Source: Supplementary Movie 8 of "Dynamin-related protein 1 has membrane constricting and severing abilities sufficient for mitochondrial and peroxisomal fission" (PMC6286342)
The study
The authors ask what Drp1 and dynamin 2, two GTPases linked to division of mitochondria and peroxisomes, each do to membranes, using knockout cells and purified proteins on artificial membrane tubes.

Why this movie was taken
It is a cell-free test of how GTP acts on a tube that already carries Drp1. Lipid tubes (cardiolipin and DOPC) were made on a passivated coverslip in a flow cell. Purified recombinant human Drp1 was first flowed in with GMP-PNP, a GTP analogue that cannot be hydrolysed, so that it assembled on the tube; GTP was then flowed in. Red is the fluorescent lipid p-Texas Red DHPE in the membrane; Drp1 itself is not shown. The tube is thinner than the optical resolution, so local brightness reports the amount of membrane, and thus tube width. Single panel, fluorescence microscopy with a 100x objective. The printed clock runs from 1 to 101 s, about 1 s per frame. Scale bar 10 µm.

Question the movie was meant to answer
What happens to the membrane tube, where along it and when, after GTP is added to preassembled Drp1?

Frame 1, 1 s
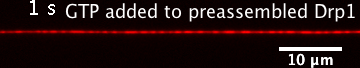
The membrane tube is a stripped-down stand-in for the narrow neck of a dividing mitochondrion, reduced to a lipid bilayer, Drp1 and nucleotide. Its cardiolipin is an anionic mitochondrial lipid that Drp1 binds, while DOPC is the neutral bulk lipid. From other work, Drp1 polymerises into helical collars around membrane. GTP binding favours assembly, and hydrolysis, triggered when GTPase domains of neighbouring turns pair, drives the conformational changes that tighten the collar. GMP-PNP allows the first step and blocks the second, so loading Drp1 with it separates assembly from hydrolysis. Incoming GTP now has to exchange with the analogue before the collars can work, and the test is whether they then only squeeze the tube, come off, or cut it.

At 1 s the tube is intact across the roughly 57 µm in view, but its lipid signal is uneven: dimmer stretches of about a micrometre alternate with brighter ones. Dimmer stretches hold less membrane per unit length, so the tube is narrower there, and these are probably where Drp1 collars sit, although Drp1 is not shown. If so, assembly alone constricts without severing. Lipid still links even the dimmest stretches, and nothing here yet shows an effect of GTP.

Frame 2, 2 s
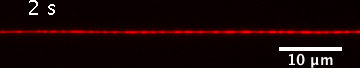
The tube did not visibly change over this second. It is still continuous, and its narrow and wide stretches keep the same positions and lengths, with lipid still bridging the narrow ones.

That persistence suggests something is holding the narrow stretches in place. On a bare fluid tube, width fluctuations should relax or wander well within a second, so fixed narrow zones fit a rigid scaffold, probably the preassembled Drp1, although a one-second interval is a weak test and local pinning to the coverslip could also hold a pattern still. No collar has yet tightened enough to cut the tube or come off enough to let it widen detectably. The frames cannot tell whether GTP has not yet reached this stretch, is still replacing bound GMP-PNP, or is already being hydrolysed with no effect on width large enough to see.

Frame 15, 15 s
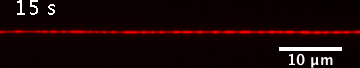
The tube still did not visibly change, and over 13 s that says more than it did over one. Its narrow and wide stretches keep their places and lengths, with no zone progressively dimming, spreading or filling back in, and lipid still bridges every narrow stretch.

In fluid bilayers, lipids typically diffuse several micrometres in this time, farther than the spacing of these zones. Individual lipids have therefore probably passed between zones while the pattern stayed put, so something is holding the tube's shape. That strengthens the case for stable Drp1 collars, though surface pinning is not excluded.

In other work, membrane-bound Drp1 hydrolyses GTP at roughly tens of turnovers per minute, so fully GTP-loaded collars should have cycled several times by now. The delay probably reflects GTP arrival or slow replacement of GMP-PNP, but hydrolysis that has not yet produced a detectable change in width remains possible.

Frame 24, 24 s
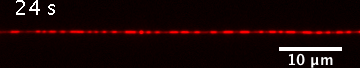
The narrow stretches are now tightening further, the first change that fits GTP acting on preassembled Drp1. Along the whole visible tube they start to dim clearly within about three seconds of each other, at 17 to 20 s, and by 24 s they hold roughly a third less lipid than before, while the wide stretches between them stay bright and keep their order. Bleaching or focus drift should dim both, so membrane is probably leaving the narrow zones. Constriction deepens where it already existed, as expected if fixed collars have begun hydrolysing GTP and squeezing. Collars coming off should instead let the tube widen. The near-synchronous onset suggests that GTP arrival or exchange for GMP-PNP set the delay, though a rise in membrane tension could also contribute.

Between 23 and 24 s a wide stretch about 1 µm long rounds up into a bulge wider than the tube. Tube on both sides is drawn toward it, by up to about 0.4 µm on one flank and 0.25 µm on the other, and less with distance. Both flanks are therefore probably still attached, because ends freed by a cut should pull apart. The bulge is more likely an uncoated segment taking up displaced membrane. Faint lipid still bridges the narrow zones, so severing is not established.

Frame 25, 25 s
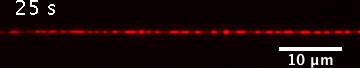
A second wide stretch has now collapsed lengthwise into a round bulge within about a second, hauling the tube on one side of it inward. The stretch, about 1.6 µm long at 24 s, shortens to a compact bulge; the next wide stretch moves roughly half a micrometre toward it, and those beyond follow by progressively smaller amounts. On the other side the tube barely moves.

This ordered pull suggests that the tube beyond the bulge is still mechanically connected, because a cut there should let it recoil away. The falling displacement probably reflects stretching of intervening narrow zones, or drag or anchoring at the coverslip. Rounding fits an uncoated segment between Drp1 collars giving way as tightening collars displace lipid and lumen fluid or raise tension, though flow could contribute.

The first bulge persists in place without retracting ends, making recoil from a cut less likely there too. Faint lipid still bridges the narrow zones, so constriction without established scission remains the reading.

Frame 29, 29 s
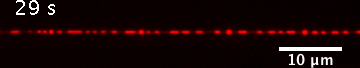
The tightening tube has produced two more bulges, making four, and its narrow zones keep constricting without visible scission. Between 25 and 26 s two more wide stretches, each about 1.3 to 1.4 µm long, collapse almost together, one near each end of the view; the bulges have rounded by 27 s and little moves after 28 s. Yet the narrow zones go on losing lipid, to about two fifths of their starting level by 29 s. This time tube on both sides of a bulge is drawn inward, by up to about half a micrometre and less with distance. Even the dimmest gap appears to pass on the pull, so both flanks are probably still connected.

Wide stretches slide while largely keeping their lengths, which weakens continuous surface pinning and favours Drp1 collars as what holds the pattern. A sphere encloses more volume than a tube of equal area, so the collars probably squeeze lumen fluid as well as lipid into these segments. The longest narrow zones have also grown, from about 1.4 to 1.6 µm; if collars lengthen as they tighten, they would slacken the tube and help segments round up. The bulges lie about 12 to 14 µm apart, perhaps because each relieves its neighbourhood. Length alone does not select them: the longest wide stretch, over 2 µm, stays tubular.

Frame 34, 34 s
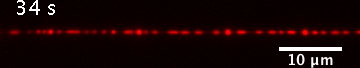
The tightening tube is still reshaping its uncoated segments. Between 29 and 31 s a fifth, smaller bulge forms as a wide stretch only about 0.9 µm long contracts into a compact round body. The neighbouring stretches shift toward it from both sides, by a few tenths of a micrometre at most, so membrane on each flank is probably still connected. A stretch this short rounding up while one over 2 µm long stays tubular further weakens length as the trigger. Local pressure from flanking Drp1 collars, or tension, may matter more.

The nearest earlier bulge creeps about 0.3 µm toward the new one over the following seconds, and the wide stretch between them shortens. Slow movement after a fast collapse fits gradual redistribution of lipid and lumen fluid through narrow necks, with coverslip drag. No gap opens by recoil. While the image is still sharp, up to 31 to 33 s, the narrow zones lose a little more lipid, reaching slightly over a third of their starting level, so squeezing continues but is slowing. The extra faintness at 34 s coincides with field-wide blur and adds no evidence of its own.

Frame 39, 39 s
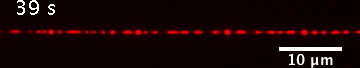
The constricted tube has entered a near-quiet phase, with no new bulge, no visible cut and no relaxation. All five bulges persist, and the wide stretches between them keep their number, order and approximate lengths. The narrow zones stay dim rather than filling with lipid, so Drp1 has probably not come off enough to release them. The general faintness at 34 s was focus blur, since the wide stretches are bright again at 39 s.

The fifth bulge keeps creeping toward its earlier neighbour, by only about 0.1 to 0.2 µm, near the limit of what can be resolved. This fits the slow tail of lipid and fluid redistribution through tight necks.

Collars with GTP available should have turned over repeatedly since tightening began, so the stall suggests that constriction has reached a balance with membrane bending resistance and trapped fluid. Some gaps are now almost too faint to show a lipid bridge, but no ends retract. Scission therefore remains unestablished, and a cut whose ends are held by collars or the coverslip is not excluded.

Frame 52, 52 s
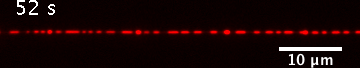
The system is now partly reversing its bulging. This revises my 39 s stall: the balance between squeezing and tube shape is still shifting. From 43 s the fifth bulge stretches back into a rod, from about 0.7 µm to just over 1 µm by 46 s and about 1.3 µm by 52 s, dimming as its membrane spreads. A second bulge, about 30 µm away, develops a tapered shoulder over 45 to 48 s. The other three stay largely round.

Beside each opening bulge, the tube on one side moves away, by up to about 0.6 to 0.7 µm next to the fifth bulge and less with distance; the other flank barely moves. This looks like the earlier inward pull being released. Because the bulges lengthen instead of gaps opening by recoil, the moving flank is probably still attached.

The narrow zones stay as dim as before, but the longest ones shorten, from about 1.6 µm at 39 s to 1.3 µm. If Drp1 collars are compacting or losing subunits at their ends, the tube between them would have to supply the missing length, which could draw the bulges out. Rising tension or falling lumen pressure, possibly through leakage, could do the same. General Drp1 release is less likely. Scission remains unestablished.

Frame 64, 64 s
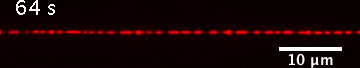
The system keeps reversing its bulging, and the reversal now reaches the three bulges that were still round at 52 s. From 52 to about 60 s the remaining bulges gradually shrink or taper, drawing out into neighbouring tube, and little moves after 60 to 62 s. Beside the two nearest the ends of the view, the tube on one flank moves outward by up to about 0.5 µm, fading with distance. The bulge opened earlier remains a rod.

Collapse took about a second, whereas unwinding takes many. That fits slow drainage of lumen fluid through tight necks or small leaks, since a rod holds less volume than a sphere of equal area.

The narrow zones stay dim between the same wide stretches, but the longest keep shortening, from about 1.3 to 1.1 µm, while wide stretches lengthen. Constriction therefore persists in depth but occupies less of the tube. Collars that compact or lose Drp1 from their ends after hydrolysis would explain this, and could pull the bulges out by taking up length; Drp1 is not shown, so this is a guess. No gap opens by recoil, and faint lipid still crosses every narrow zone, so scission remains unestablished.

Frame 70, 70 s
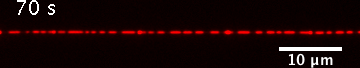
The tube, almost still at 64 s, begins to slide from about 68 s, without visible scission. From the first bulge to the last, nearly every segment shifts the same way, by about 0.2 to 0.25 µm over 68 to 70 s. Tube beyond the last bulge moves about half as far, and tube outside the first bulge less still. One central bulge stays in place while segments on both its sides move. Stage drift would have carried it along, so the tube itself is probably being pushed by flow or pulled by distant tension past a bulge stuck to the coverslip.

Next to that bulge, the narrow zone on the receding side lengthens from roughly 0.8 to 1.1 µm, the zone on the other side shortens, and the bulge grows more compact. The longer zone could be a constricted neck stretching, or a cut whose ends slowly part. The gradual change, and faint lipid still bridging the zone, favour a neck but do not exclude a very short cut.

The joint movement suggests that the constricted necks carry force from segment to segment. The narrow zones have not refilled with lipid, so Drp1 constriction probably persists.

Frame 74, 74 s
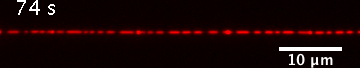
The tube now slides back: the shift begun at 68 s reverses by 72 s, with no visible scission. Nearly every segment between the first and last bulges returns by about 0.2 to 0.25 µm, and then little moves to 74 s. The roundest central bulge again stays put while both its flanks move, so segments on one side slide away from it and those on the other move toward it. Beyond the last tapered bulge the tube does not return, and the rod-like part of that bulge lengthens by about 0.2 µm, probably supplying the length.

A push and return within about four seconds fits a brief pulse of flow or tension acting on a tube held at a few points. I earlier argued against continuous pinning; local anchoring now looks more likely.

The narrow zone that had stretched beside the central bulge shortens again, from about 1.1 to 0.9 µm, while the zone on its other side lengthens. Recovering its length is what an attached, flexible neck would do, which weakens the idea of a restrained cut there. Narrow zones do not refill, so Drp1 constriction probably persists. The dimming toward one end is accompanied by blur and need not mean membrane loss.

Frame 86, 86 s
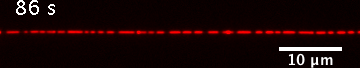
The tube slowly finishes unwinding its bulges, with no visible scission. The roundest central bulge flattens, and the rounded end of the last tapered bulge merges into its rod. Brightness and sharpness recover together by 86 s, so the preceding dimming was mainly defocus, not membrane loss. Movement is slight: little shifts until about 81 s, then nearly the whole tube creeps the same way by little more than 0.1 µm. Segments beyond the last bulge move too, so the anchoring I inferred there at 74 s was at most temporary. Slow flow, or tension acting against weak coverslip contacts, could produce this.

The order of wide and narrow segments is unchanged more than a minute after tightening began, but constriction now occupies less of the tube. The longest narrow zones measure just under 1 µm, against about 1.6 µm at 39 s, and several short ones have brightened, so some membrane has probably returned at their margins. Drp1 collars may be compacting or receding from their ends while their cores still constrict. That would also tighten the tube by taking up length.

Faint lipid can still be followed across every narrow zone, so only a cut too short to resolve could have escaped notice.

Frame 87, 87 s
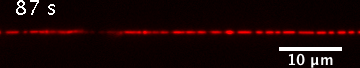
The tube has now been cut, the first convincing scission, roughly 65 to 70 s after tightening began. Within one second a gap of nearly 4 µm opens where four short wide stretches lay. Both sides recoil from it. On one flank the tube shifts away by about 1 µm near the gap, falling to about 0.25 µm at the roundest central bulge and almost nothing beyond. On the other, stretches crowd into a blurred, compacted end.

Faint remnants in the gap match the old segment positions, so the exposure probably caught the tube both before and after the break. Which narrow zone failed is therefore unresolved, though a Drp1-constricted neck is likely.

Such recoil shows that the tube was under tension and that its necks carried load until now, weakening the restrained-cut alternative here. The central bulge re-rounds, supporting tension as what drew bulges out. Drp1 constriction probably primed the neck, but tension or light-induced membrane damage could have completed the cut.

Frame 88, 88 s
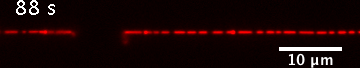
The cut is now complete and both free ends are still retracting, so this is scission rather than extreme thinning. The gap widens from about 4 to about 7.5 µm, and the faint remnants vanish without reappearing, which supports the reading that the 87 s exposure caught the break in progress.

Each end bends off the original axis: a small hook on one side, and on the other a curl reaching about 1.5 µm. Without tension, the tube is slack enough to fold or swing aside. Both ends go the same way, so flow may contribute. Near the cut, wide stretches run together and their gaps are hard to see, probably because segments have piled up, although local Drp1 release is possible.

Farther away, segments shift by only about 0.1 to 0.3 µm, and the bulge on the shorter flank becomes rounder and brighter, as expected when tension drops. Distant narrow zones stay dim and do not refill, so most Drp1 constrictions probably persist uncut.

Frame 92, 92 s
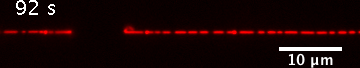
The cut tube has finished recoiling, and its free ends now swing loosely. The gap's on-axis edges stay put from 88 to 92 s. From the longer flank, a tail roughly 1.5 to 2 µm long points sideways, drops out of view at 90 s, reappears, then curls back over its own tube by 92 s. The shorter flank's hook also comes and goes. These reversals fit thermal motion in and out of focus, and weaken the case for steady flow bending both ends at 88 s.

The tail pivots at one spot while the rest stays straight, so a coverslip contact probably stopped the recoil there. Bending this tightly suggests a flexible hinge, perhaps membrane without a stiff Drp1 coat.

On the longer flank, segments creep up to about 0.2 µm away from the cut, a slow relaxation. A narrow zone is again resolved near the shorter flank's end, weakening local Drp1 release there. Elsewhere the narrow zones stay dim, with no second cut visible.

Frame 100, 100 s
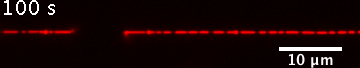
The severed tube has reached a slow, slack end state: the free ends neither rejoin nor retract further, and no second cut appears. The gap holds at about 8 µm while both tips keep flicking to either side. They bend the same way at 93 s but opposite ways by 100 s, which supports thermal motion over a steady flow.

On the longer flank, the bulge nearest the cut creeps about 0.3 µm away from it, mostly by 97 s, and a farther bulge by about 0.2 µm. The tip's pivot stays put, so the end stretch between pivot and bulge lengthens slightly, probably drawing in lipid from the loose tail or the tail itself.

Narrow zones stay dim on both flanks, so Drp1 constriction probably outlasts the loss of tension. GTP therefore appears to have tightened many sites, while only one break is established. Membrane width alone cannot show whether Drp1, tension or light damage completed that cut.

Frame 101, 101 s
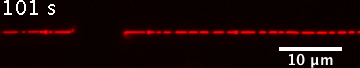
The severed tube did not visibly change over this last second, apart from the shorter flank's free tip flicking further sideways, as a slack, thermally agitated end would. The gap stays open at about 8 µm, segments on both flanks hold their positions, and the narrow zones remain dim, so neither rejoining, a second cut nor general Drp1 release is visible.

The movie therefore ends with two separable outcomes. Constriction began to deepen at many preformed narrow zones almost together, at about 17 to 20 s, and deepened over the next 10 to 15 s; those zones later shortened without losing their cores. The one established break came at about 87 s, on a tube still under tension. That fits GTP hydrolysis by Drp1 making necks prone to failure, with scission a rarer, later step. Slackening after the cut may now spare the remaining necks. Showing that Drp1 itself made this cut would need labelled Drp1 on this tube, repeated tubes, and controls without GTP under the same illumination.

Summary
Drp1 preassembled with GMP-PNP on this cardiolipin tube probably forms separate collars, because at 1 s narrow stretches already alternate with wide ones; in companion movies of the same study, labelled Drp1 coincides with dim stretches. The pattern holds for about 17 s, presumably while GTP arrives and replaces the analogue. From about 17–20 s the narrow zones dim almost together, losing roughly two thirds of their lipid by about 33 s, which fits GTP hydrolysis tightening collars already in place. Squeezed lipid and lumen fluid probably enter the uncoated segments between them. Five of these round into bulges between 23 and 31 s, pulling in neighbouring tube. From 43 s the bulges draw out again, while the longest narrow zones shorten from about 1.6 µm to just under 1 µm by 86 s, keeping constricted cores. At 87 s the tube breaks among closely spaced narrow zones and recoils, so it was under tension. By 88 s the gap is about 7.5 µm, and the free ends then flick loosely. Most narrow zones stay dim to 101 s, so constriction outlasts both bulging and the cut. Drp1's activity here is inferred from membrane width.

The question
The movie answers partly: clearly for constriction, less so for what causes the cut. After GTP, the tube tightens at preexisting narrow zones along its whole visible length, starting at about 17–20 s, fastest from 21 to 30 s and complete by about 33–40 s (compare 1 and 39 s). It does not widen back wholesale, as general Drp1 release would predict, though the constricted zones later shorten. One convincing scission follows at 87 s and is confirmed at 88 s; the open gap persists at 101 s. It falls in a region of several constrictions, but the exact neck is unresolved. Faint lipid spans every narrow zone until then, so an earlier cut would have to be too short to resolve. In companion movies with labelled Drp1, cuts open at the edge of a Drp1 coat or beneath it, which makes a Drp1-linked cut plausible here. Unlabelled Drp1, membrane tension and possible light damage still prevent this single tube from proving it.

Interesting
1. Wide segments round up within about a second, then draw out over tens of seconds, just as the narrow zones lengthen slightly and later shorten. Necks may trap lumen fluid that drains or leaks, while collars that change length slacken and then re-tension the tube. The shape changes are certain; the mechanism is a guess. A lumenal dye, labelled Drp1 and tubes held at controlled tension would test it.

2. Scission comes almost 70 s after tightening starts, and only one cut is established among many narrow zones. Constriction may prime necks for a rare, tension-assisted failure. The delay is clear; its cause is a guess. In another group's assay, wild-type Drp1 alone did not cut model membranes (PMC10761769), so conditions matter. In a companion movie with Drp1 and GTP, thin tubes were cut repeatedly while thick tubes in the same illuminated field stayed intact, which argues against light alone. Cut rates across many tubes, with varied tension and illumination, GMP-PNP kept in place of GTP, and hydrolysis-deficient Drp1, would separate these causes.

3. Narrow zones lose about two fifths of their length after 40 s, yet most keep a constricted core even after recoil. Collars may compact, or shed Drp1 from their ends as hydrolysis proceeds. The shortening is well supported in the longest zones; the cause is speculative. Imaging labelled Drp1 alongside lipid, with GTP washout, would test it.

